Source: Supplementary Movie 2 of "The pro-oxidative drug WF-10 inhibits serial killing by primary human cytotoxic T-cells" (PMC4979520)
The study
The authors treat primary human cytotoxic T cells (CTLs; CD8+ T cells stimulated with PHA, then IL-2) with WF-10, a chlorite-containing pro-oxidative drug, and test how they interact with target cells. Targets are P815 mouse mastocytoma cells loaded with the anti-CD3 antibody OKT-3, which stimulates the CTLs.

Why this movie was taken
It is the drug-treated condition (CTLs preincubated with WF-10, 200 µM in the matching figure); Supplementary Movie 1 is the untreated control. Single-panel brightfield time-lapse, no fluorescent marker, 60x water objective, 37 °C and 5% CO2. Red letters on white mark the effector (E, the CTL) and two target cells (T) in the first frame; the labels are absent from the last. The methods give an image every 2 min for 2 h, but the file has about 300 distinct frames, so the time per movie frame is unsure. No clock or scale bar is visible in the frames supplied. The authors list rounding, shrinking and blebbing as signs of apoptosis.

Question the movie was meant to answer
How does the labelled CTL behave towards the target cells over time, and what happens to each target?

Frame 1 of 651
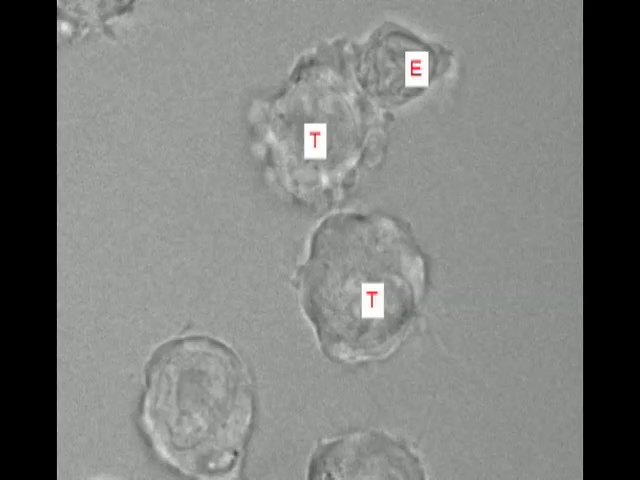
A human cytotoxic T cell, pretreated with the oxidant WF-10, is pressed against one of two labelled P815 mastocytoma targets. The OKT-3 antibody on each target engages CD3 on the T cell, so any target can trigger it regardless of the peptide it presents. In CTLs generally, such triggering builds an adhesive synapse, calcium rises, and the centrosome and lytic granules move to the contact to release perforin and granzymes; Fas ligand can also kill. The CTL can then detach and attack another cell. The experiment asks whether the drug-exposed CTL still adheres, kills and moves on.

The touched target already looks damaged: blebs cover its whole margin, including the side away from the CTL, and its outline is ragged. That fits apoptosis and suggests the lethal hit may have come before filming, though one frame cannot show who delivered it or rule out earlier, spontaneous death. The CTL is smaller than the targets and tapers away from the contact, a polarised shape suggesting it is still able to crawl. The second target lies just beyond the first, smooth-edged and without obvious blebs, apparently intact and not touched by the CTL, as are the unlabelled neighbours, providing a within-field comparison.

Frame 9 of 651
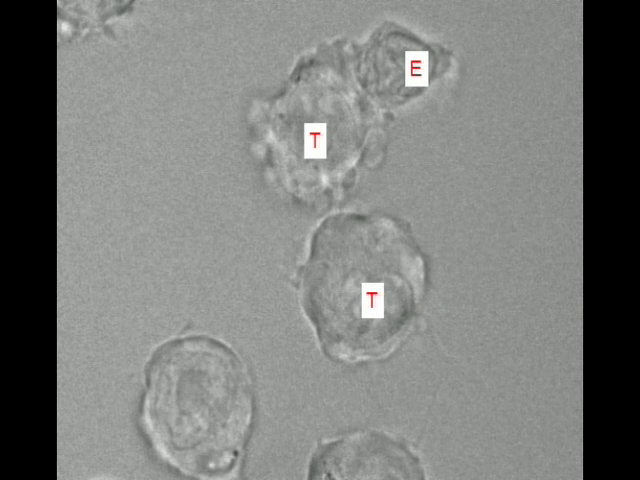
The system has not visibly changed. The CTL keeps its contact with the blebbing target and its tapered rear, and the second target stays whole and untouched by the CTL.

This stillness says little about the biology. Individual blebs on the dying target keep the same size and position, whereas blebs driven by actomyosin contraction generally swell and retract within a minute or two. Either very little real time has passed, probably because the labelled opening image is being held on screen, or the blebs have stopped cycling, as can happen late in cell death. The unlabelled neighbours are equally still, which favours the first explanation. The unchanged contact therefore should not yet be read as a stable synapse, or as a CTL immobilised by WF-10. Whether it can let go and reach the second target remains open.

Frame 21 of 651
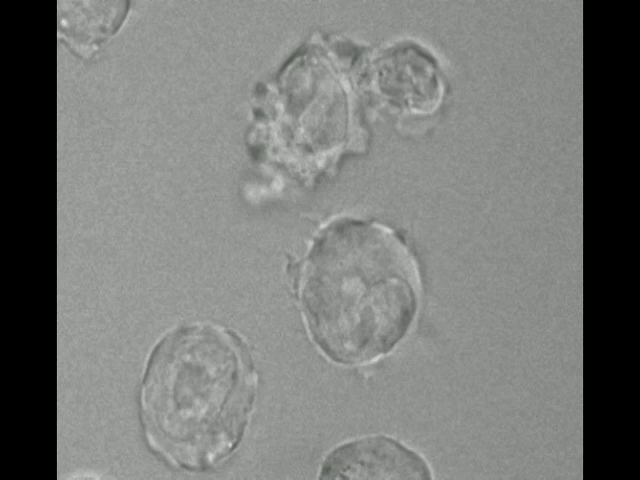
The contacted target is still dying: its body has narrowed and pulled back from the second target. Its blebs were rearranged in two steps, first into discrete rounded knobs, then into a jagged margin with a cluster on the side away from the CTL and a blurred lump at the edge that may be a bleb breaking off or lying out of focus. Bleb remodelling and shrinkage together fit apoptosis, in which caspase-activated ROCK1 typically drives actomyosin contraction. The blebs are therefore still active, and the earlier stillness came from held images.

The CTL has lost its taper. It first lay broadly along the target, then drew into a compact sphere joined to it by a narrower, bleb-filled zone. The contact has become smaller, but this alone does not show that the CTL is letting go: rounding, rotation of the pair or drug stress could each produce it, and the CTL itself shows no clear blebbing. It has not moved toward the second target, which remains full-sized and without obvious blebs.

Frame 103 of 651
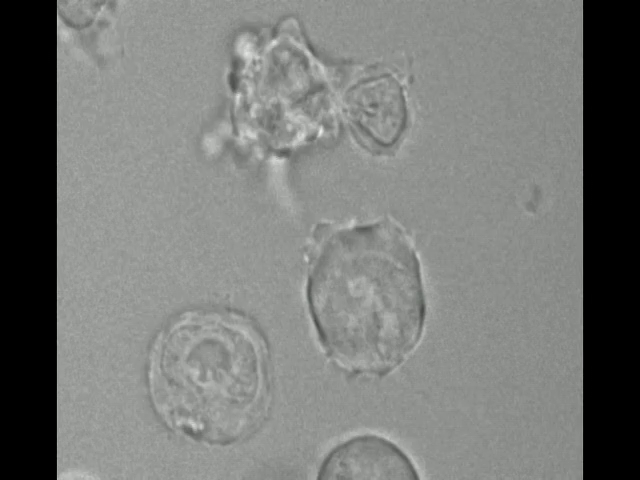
The CTL is still holding the dying target although the corpse has swung around it. The dying target lurched away from the second target by about one CTL diameter and came partly back, while the CTL itself moved much less and the neighbours hardly at all at that moment, so this was not drift of the field. The junction held as a pivot, which shows it is mechanically strong but flexible. The CTL is also not inert: from its rounded body it pushed short, changing protrusions from its free side, toward the second target, then withdrew them. It now narrows to a point at the contact, with lines converging there, probably membrane or cytoskeleton under tension. WF-10 has therefore not abolished its shape changes, but they have not become directed crawling.

The contacted target kept forming and reshaping large round blebs, then contracted into a smaller, coarser body with fewer distinct blebs, consistent with advancing apoptosis. An out-of-focus process now extends from it toward the second target. That target keeps its size and shows only fine projections and ruffles at its edge, also seen on a neighbour, so they do not indicate killing.

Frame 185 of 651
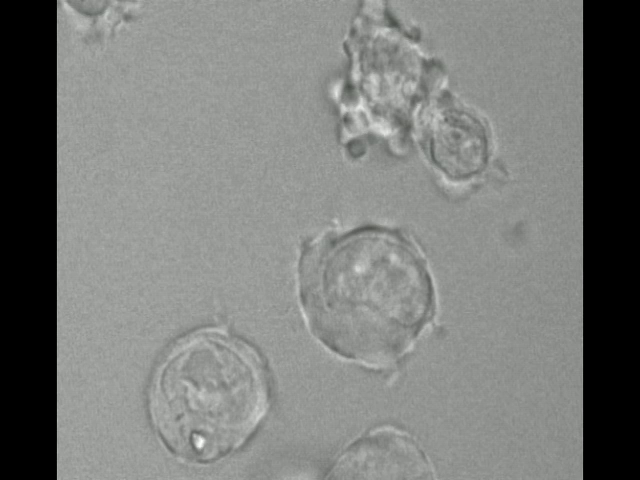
The CTL now appears to be crawling and pulling on its dying target, so its shape changes have become directed movement. It ruffled around its rounded body and put out a long, out-of-focus process from the side opposite the contact. Its whole body, interior included, then stretched into a narrow cylinder along that line before the cell rounded up again at the leading end. It ended up more than one CTL diameter ahead, and the dying target followed while the neighbours stayed nearly in place. Protrusion followed by elongation and re-rounding in the same direction is what an actin-driven crawling cell does, so passive drift alone is unlikely, though it may have contributed.

The link stretched into a narrow bridge as the CTL rounded up at the front, then shortened as the CTL was drawn back about half its diameter and the cells came together again: adhesion resisted the pull rather than releasing. Whether this is a persisting synapse or a sticky membrane tether is unclear. WF-10 has not abolished motility, but detachment has not occurred.

The dying target keeps rearranging its blebs and has elongated, tapering at its far end where the field cuts it off. The path skirts the second target, which becomes rounder but remains full-sized and unblebbed, with no sign of killing.

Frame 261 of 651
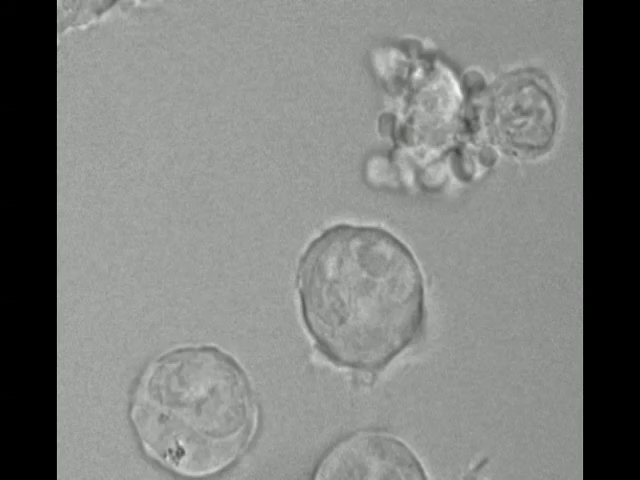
The CTL still has not released its dying target, and the pair keeps moving and turning together. Ruffles and thin lamellae appeared on the CTL's free side as it passed the second target, coming within about half a CTL diameter of it without making contact. The conjugate then shifted away, and in a single step between two images the CTL swung around to the target's flank by about two-thirds of its own diameter. Neighbours moved much less, so actin-driven crawling remains the likeliest motor, but its heading does not persist, and torque or slippage at the bleb-filled junction could also turn the pair. The CTL is unblebbed and ends with a broader margin.

The dying target's blebs changed from a crowded cluster to separate spheres around a rounder core, then to a ragged margin and large balloons, so its cortex is still remodelling. No clear swelling or collapse marks final lysis.

The second target remains untouched and unblebbed, slightly narrower with a pointed edge. Its nuclear outline is less distinct, but a neighbour's interior also changed, so focus may contribute.

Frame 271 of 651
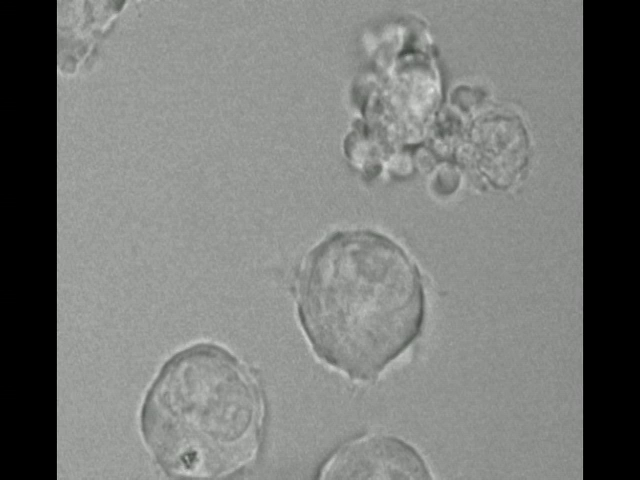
The CTL still holds its dying target, and the conjugate has turned and moved back toward the second target by less than one CTL diameter. Every cell stayed frozen, then all of them changed together, including the nuclear position and granule cluster of an unlabelled neighbour. Held images followed by skipped time explain this better than a sudden burst of activity, so only the size of each step is informative, not its abruptness.

The target's blebs have been rearranged again: its body is narrower, and beads and a round balloon now fill the junction. This fits continuing apoptotic fragmentation, with blebs or vesicles probably still bridging the cells. The CTL looks slightly smaller, with a crinkled margin and grainier interior. That could be cortical contraction, early drug stress or a focus change; it has no clear blebs of its own.

The second target remains untouched and unblebbed, tapering more at its far pole. A cell at the field's edge shows rounded knobs, as it did briefly earlier; these are possibly blebs, without visible contact with this CTL.

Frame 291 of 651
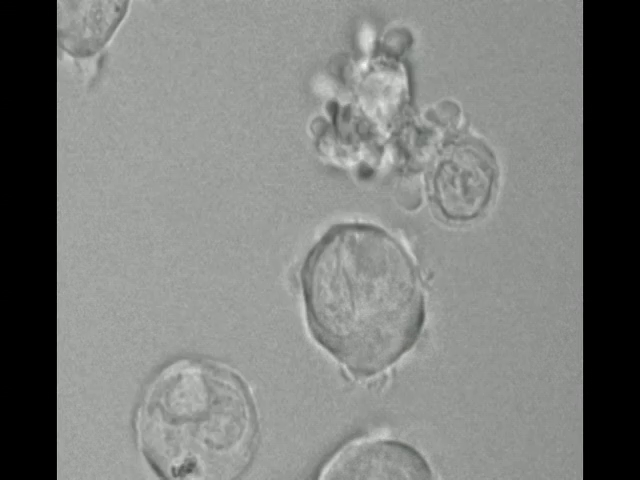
The CTL remains attached to its dying target and has moved with it closer to the second target, leaving a gap. Its outline is smooth again, with a thin cytoplasmic rim around a sharply outlined nucleus, so the crinkling I noted was transient or focal and does not support progressive drug damage. The prominent nuclear edge and internal strands could be chromatin condensation, but a focal plane through the nucleus is as likely; the CTL has no blebs.

The dying target's body has become smaller and more irregular while its blebs regrouped. One balloon hung on a narrow neck beside the junction, then turned paler and broader, perhaps through swelling and dilution of its contents, or defocus. Material still bridges the pair.

The second target remains intact, its pointed pole blunting into small projections, probably ordinary cortical activity. The cell at the field's edge, whose knobs I suspected were blebs, now has a smooth margin and a trailing process, which argues against apoptosis there.

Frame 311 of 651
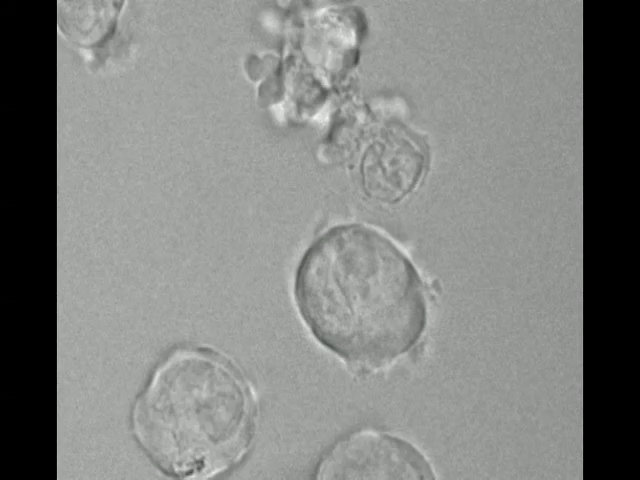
The CTL has moved along the near side of the second target while still attached to its dying target. In one step it travelled slightly more than its own diameter, ending between the two, then shifted slightly back. Its granular cytoplasm lies toward the dying target and its nucleus toward the second target. This fits either a crawling T cell trailing its cargo from a sticky rear, or a CTL still polarised toward its old synapse. A gap of only about a quarter to a third of a CTL diameter remains, with no flattening of either surface, so no second conjugate is evident.

The dying target was displaced with it and is partly out of view. Its blebs regrouped and the junctional balloon was replaced by others, while a beaded bridge stretched between the cells. This supports a persistent membrane tether.

The second target rounds up, its pointed pole now a ruffled patch, with no apoptotic blebbing. Each image has been held for ten frames; if each represents the stated 2 min, the large step took about 2 min, roughly 4-5 µm/min for a CTL of typical size (8-10 µm, assumed), a plausible pace for T-cell crawling.

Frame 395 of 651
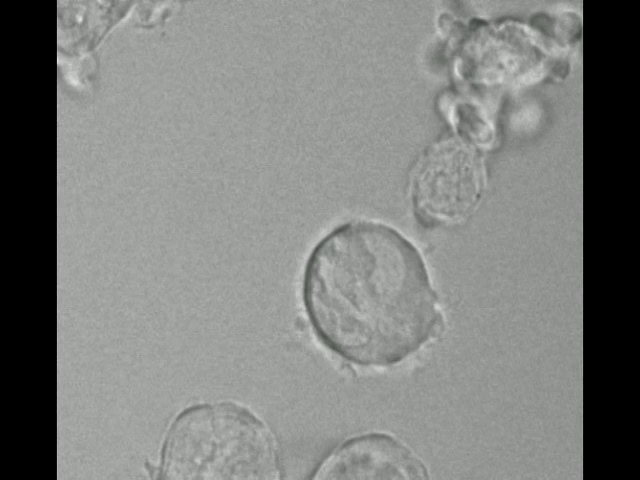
The CTL is now reaching toward the second target while still joined to its dying one. It first moved away, then hovered with its nucleus centred in a ruffling rim, spread thin lamellae toward the second target, and finally elongated, with a small dark tip nearly at that cell's edge. Actin-driven probing is the likely cause, but no flattened contact shows a new synapse. The sharp nuclear outline faded as the interior became grainy, favouring focus over the chromatin condensation I considered.

The dying target swung around the CTL by about two CTL diameters while the CTL itself moved less. The link therefore acts as a flexible tether, and simple towing explains this poorly; flow or torque may move the corpse. Its beaded bridge gave way to a short chain of vesicles, and large balloons persist, so remodelling continues without full disintegration.

The second target rounds further, full-sized and without apoptotic blebs. An unlabelled neighbour moved about half its diameter, so displacement alone is weak evidence for CTL crawling.

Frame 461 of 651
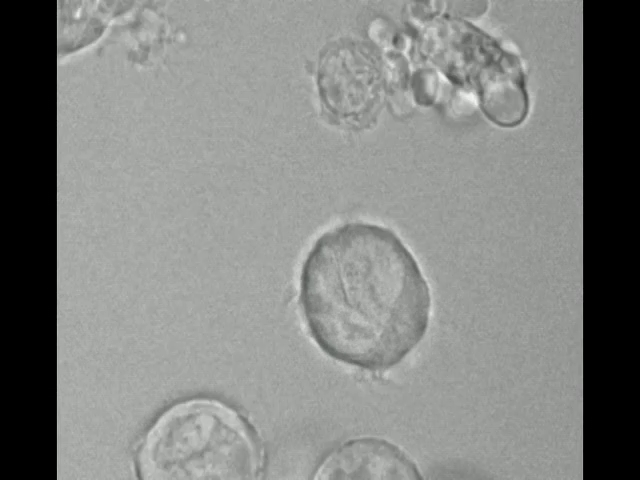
The CTL has withdrawn from the second target without forming a conjugate, so the probing in my last note did not become an attack. It first stayed within about a quarter of its diameter of that cell, with neither surface flattening, then backed off by about two-thirds of its diameter and hovered there. Over three successive images it then moved away by about one and a half CTL diameters, with a ruffled fringe facing the cell it was leaving. The CTL travelled farther than its dying target while the neighbours shifted little, which is compatible with active crawling; but the fringe lay on the trailing side, so pivoting of the pair could also account for part of the move. A cluster of blebs still joins the pair as they swing side by side. The tether, a still-engaged synapse, or the lack of any firm contact through which OKT-3 could trigger adhesion could each explain the failure; the drug's role cannot be judged here.

The dying target grows a large clear balloon at its far pole, probably where membrane has separated from a weakened cortex, but it has not collapsed. The second target sprouts fine spikes and then smooths, staying full-sized and unblebbed. The CTL also remains unblebbed.

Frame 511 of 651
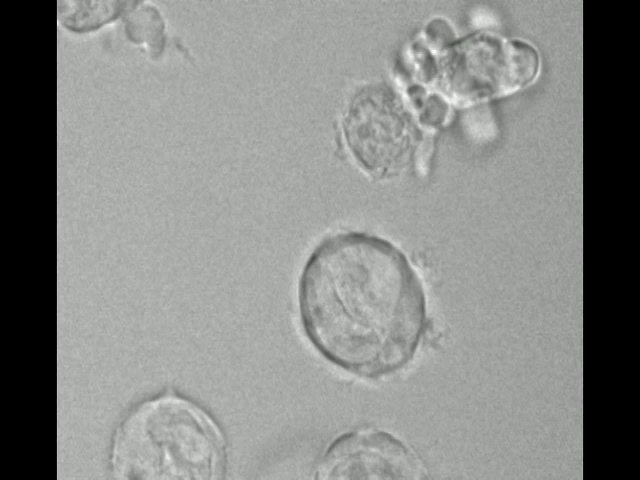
The CTL has turned back toward the second target while still joined to its dying one, so the withdrawal in my last note was not a lasting change of course. It swung a little over half its diameter around the corpse, which pivoted but moved less, then hovered with a gap of slightly less than a CTL diameter. Ruffles and thin lamellae formed on its free side, probably from actin-driven probing, but no new contact followed. The CTL remains unblebbed.

The dying target's balloon lost its clear lumen and merged into a broad, granular end, leaving only a short cap. I called it membrane lifted from a weakened cortex; its apparent refilling suggests cytoplasm can still flow into it, though rotation may contribute. Blebs at the junction regrouped again without breaking the link, and the body shows no final collapse.

The second target stays full-sized and unblebbed. Fine projections moving from its far pole to its flank fit ordinary cortical activity, and its neighbour also shifted and briefly pointed its margin.

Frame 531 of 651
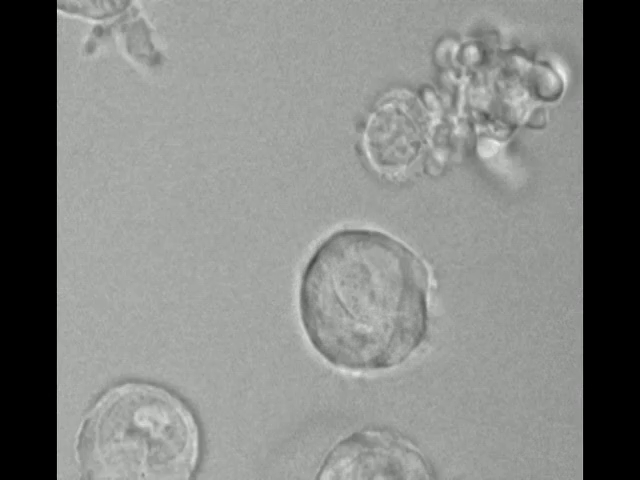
The dying target is breaking up further while the CTL still holds it. Its broad, granular end, which I had read as refilled by cytoplasm, first split into rounded lobes with a chain of beads against the CTL. Those beads were then replaced by smaller, crowded vesicles, and an out-of-focus process extended toward the second target. Cortical contraction dividing the cell into apoptotic bodies is the likely cause, though rotation may have exposed existing lobes. The fragments stay clustered, so this is not yet complete dispersal, and clear lysis is not evident.

The CTL shifted by only about a quarter of its diameter and opened no new contact. An unlabelled neighbour moved farther, so this step is no evidence of crawling. The CTL's nuclear outline has returned inside a thin rim of cytoplasm, probably through focus, and it has no apoptotic blebs.

The second target stays full-sized and uncontacted. Its flank projections merged into a thin ruffle that then shortened, consistent with ordinary cortical activity.

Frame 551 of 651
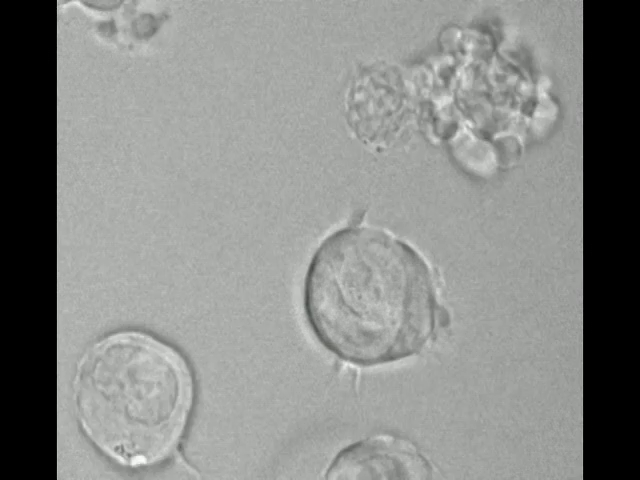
The dying target has drawn its fragments back into a compact cluster instead of shedding them, so the break-up in my last note has not become dispersal. Its lobes and bead chain first regrouped around the body, then packed close against the CTL. The blurred process I described as reaching toward the second target now looks like a balloon-like bleb: it broadened, then shortened beside another rounded vesicle. Residual cortical contraction and adhesion between fragments probably hold the corpse together, though rotation could contribute.

The CTL moved with it about half a CTL diameter away from the second target. An unlabelled neighbour, trailing a thin fibre, moved farther, so crawling is not proven. The CTL's nuclear edge faded into a grainy interior and its rim became faint and uneven, probably through focus; it still lacks clear blebs.

The second target put out fine spikes, a short projection facing the CTL and a small flank knob, without contact or shrinkage. These are most likely actin-based cortical protrusions; one small knob is not evidence of apoptosis.

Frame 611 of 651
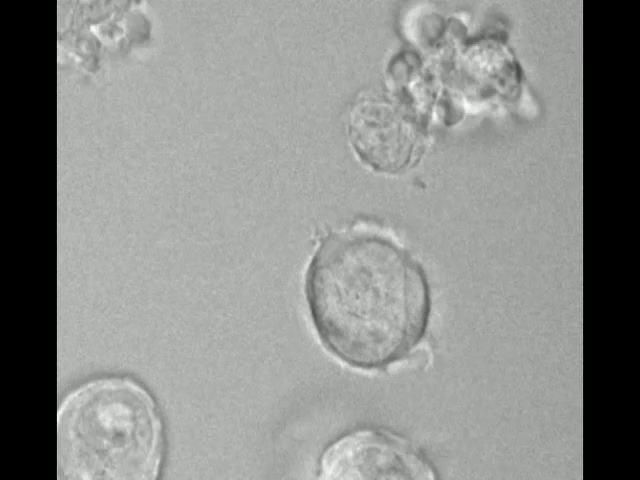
The CTL still has not let go of the corpse, but the pair has pivoted so that its free side now faces the second target. The CTL approached by about half its diameter, then slid sideways and stopped, leaving a gap of somewhat less than one diameter. With no flattened contact, this is another approach without an attack. Slow crawling or passive rotation could each explain it, since an unlabelled neighbour moved at least as far early on.

The dying target separated again into distinct spherical blebs around a small core, then regrouped, with several still pressed against the CTL. These reversals suggest a fragmented but cohesive corpse, with rotation perhaps contributing.

The second target became angular, then rounded and raised a ruffled fringe facing the CTL. It stays essentially full-sized and unblebbed, so this is probably cortical activity. The small rod beside the CTL changes position freely, so it is loose material, not a protrusion.

The cell at the far corner, cut by the field edge throughout, carries rounded vesicles and a short chain of beads beside a margin that is still smooth, then puts out flat lobes. This may be early blebbing or only protrusion and debris; most of the cell is out of view, and it is not touched by this CTL in view.

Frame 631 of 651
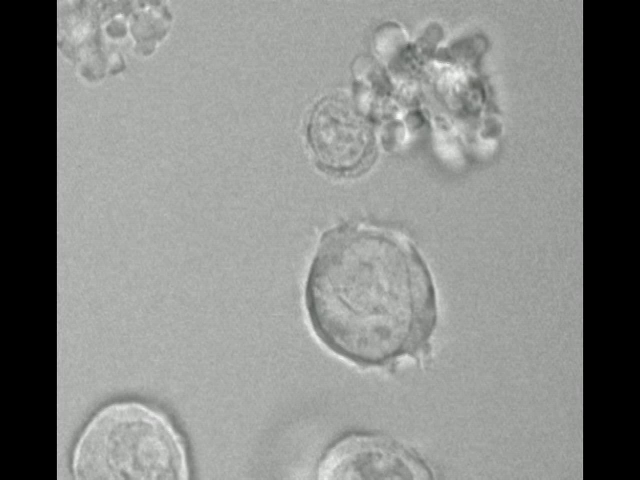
The CTL is still carrying the corpse, and in two steps it slid along the face of the second target by a little over half its own diameter. The gap did not close, so proximity again produced no conjugate. The corpse shifted the same way, while an unlabelled neighbour moved a similar distance in a different direction. Uniform flow therefore cannot explain the motion, though crawling and local drift remain possible. The CTL briefly showed folded lines inside and a wispy fringe facing the second target, then a round, granular nucleus inside a smooth rim. This suggests reversible ruffling plus a focus change; it has no apoptotic blebs.

The corpse's blebs spread into a looser, grape-like cluster, with several still bridging to the CTL, so fragmentation continues without dispersal. The second target stays full-sized as its fringe shortens and its flank projection becomes small tufts, most likely cortical remodelling.

The cell at the far corner now shows several rounded lobes. They could be apoptotic blebs, but lobes on this same cell have come and gone before and its body is mostly out of view, so its death is not established.

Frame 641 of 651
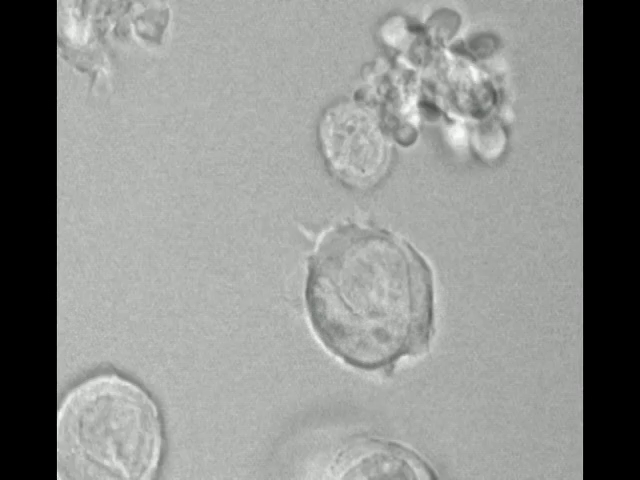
The CTL and the second target have come a little closer, but the CTL still holds its corpse and no synapse has formed. The CTL shifted by about a fifth of its diameter and became slightly oval toward the second target, leaving a gap of about half a CTL diameter to the cell body and less to the tuft described below. An unlabelled neighbour moved farther in another direction, so this step does not prove crawling. The CTL's nuclear rim has faded again, probably through focus, and it remains unblebbed.

The second target contributes to the approach: a faint tuft now faces the CTL and a forked spike has grown from its shoulder, while its far-side tufts merge into a smoother ruffle. These are probably actin-based protrusions, and it stays full-sized.

The corpse's blebs are more distinct, and smaller vesicles at the junction still bridge to the CTL, so fragmentation continues without release. The cell at the far corner now shows fewer rounded lobes and a short process, a reversal that fits changing protrusions at least as well as progressive breakdown.

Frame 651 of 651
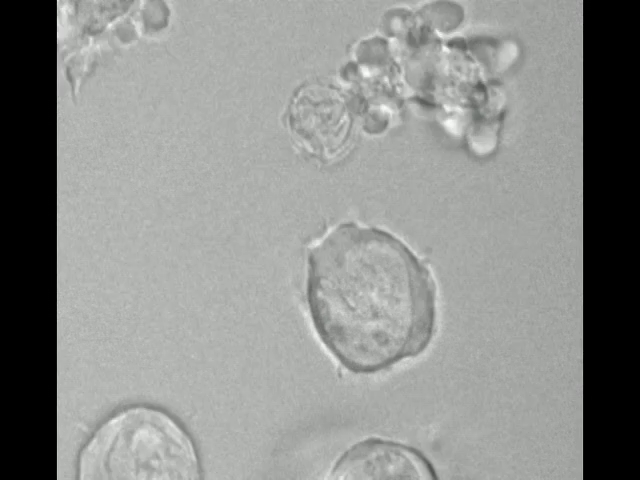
The CTL ends the movie backing away from the second target with its corpse still attached, so the approach in my last note again led to no synapse. In one step it moved about half its diameter, widening the gap to nearly a full diameter. The corpse's main body moved less, so vesicles between them spread into a looser bridge that held. An unlabelled neighbour moved at least as far the opposite way, so crawling remains unproven for this step. The CTL looks smaller, with folded internal lines and a wispy rim, as it did before and then lost, probably through ruffling and focus; it has no clear blebs.

The second target withdrew its forked spike and most tufts, and finishes full-sized and unblebbed. The corpse remains fragmented but cohesive.

Over the whole movie, this CTL stayed bound to one dying target and never conjugated with the other. In the untreated control the labelled CTL also starts on a blebbing target, but later appears to spread onto its second target, which afterwards shrinks and becomes irregular. The contrast fits impaired detachment limiting serial killing under WF-10, but it rests on one CTL in each condition.

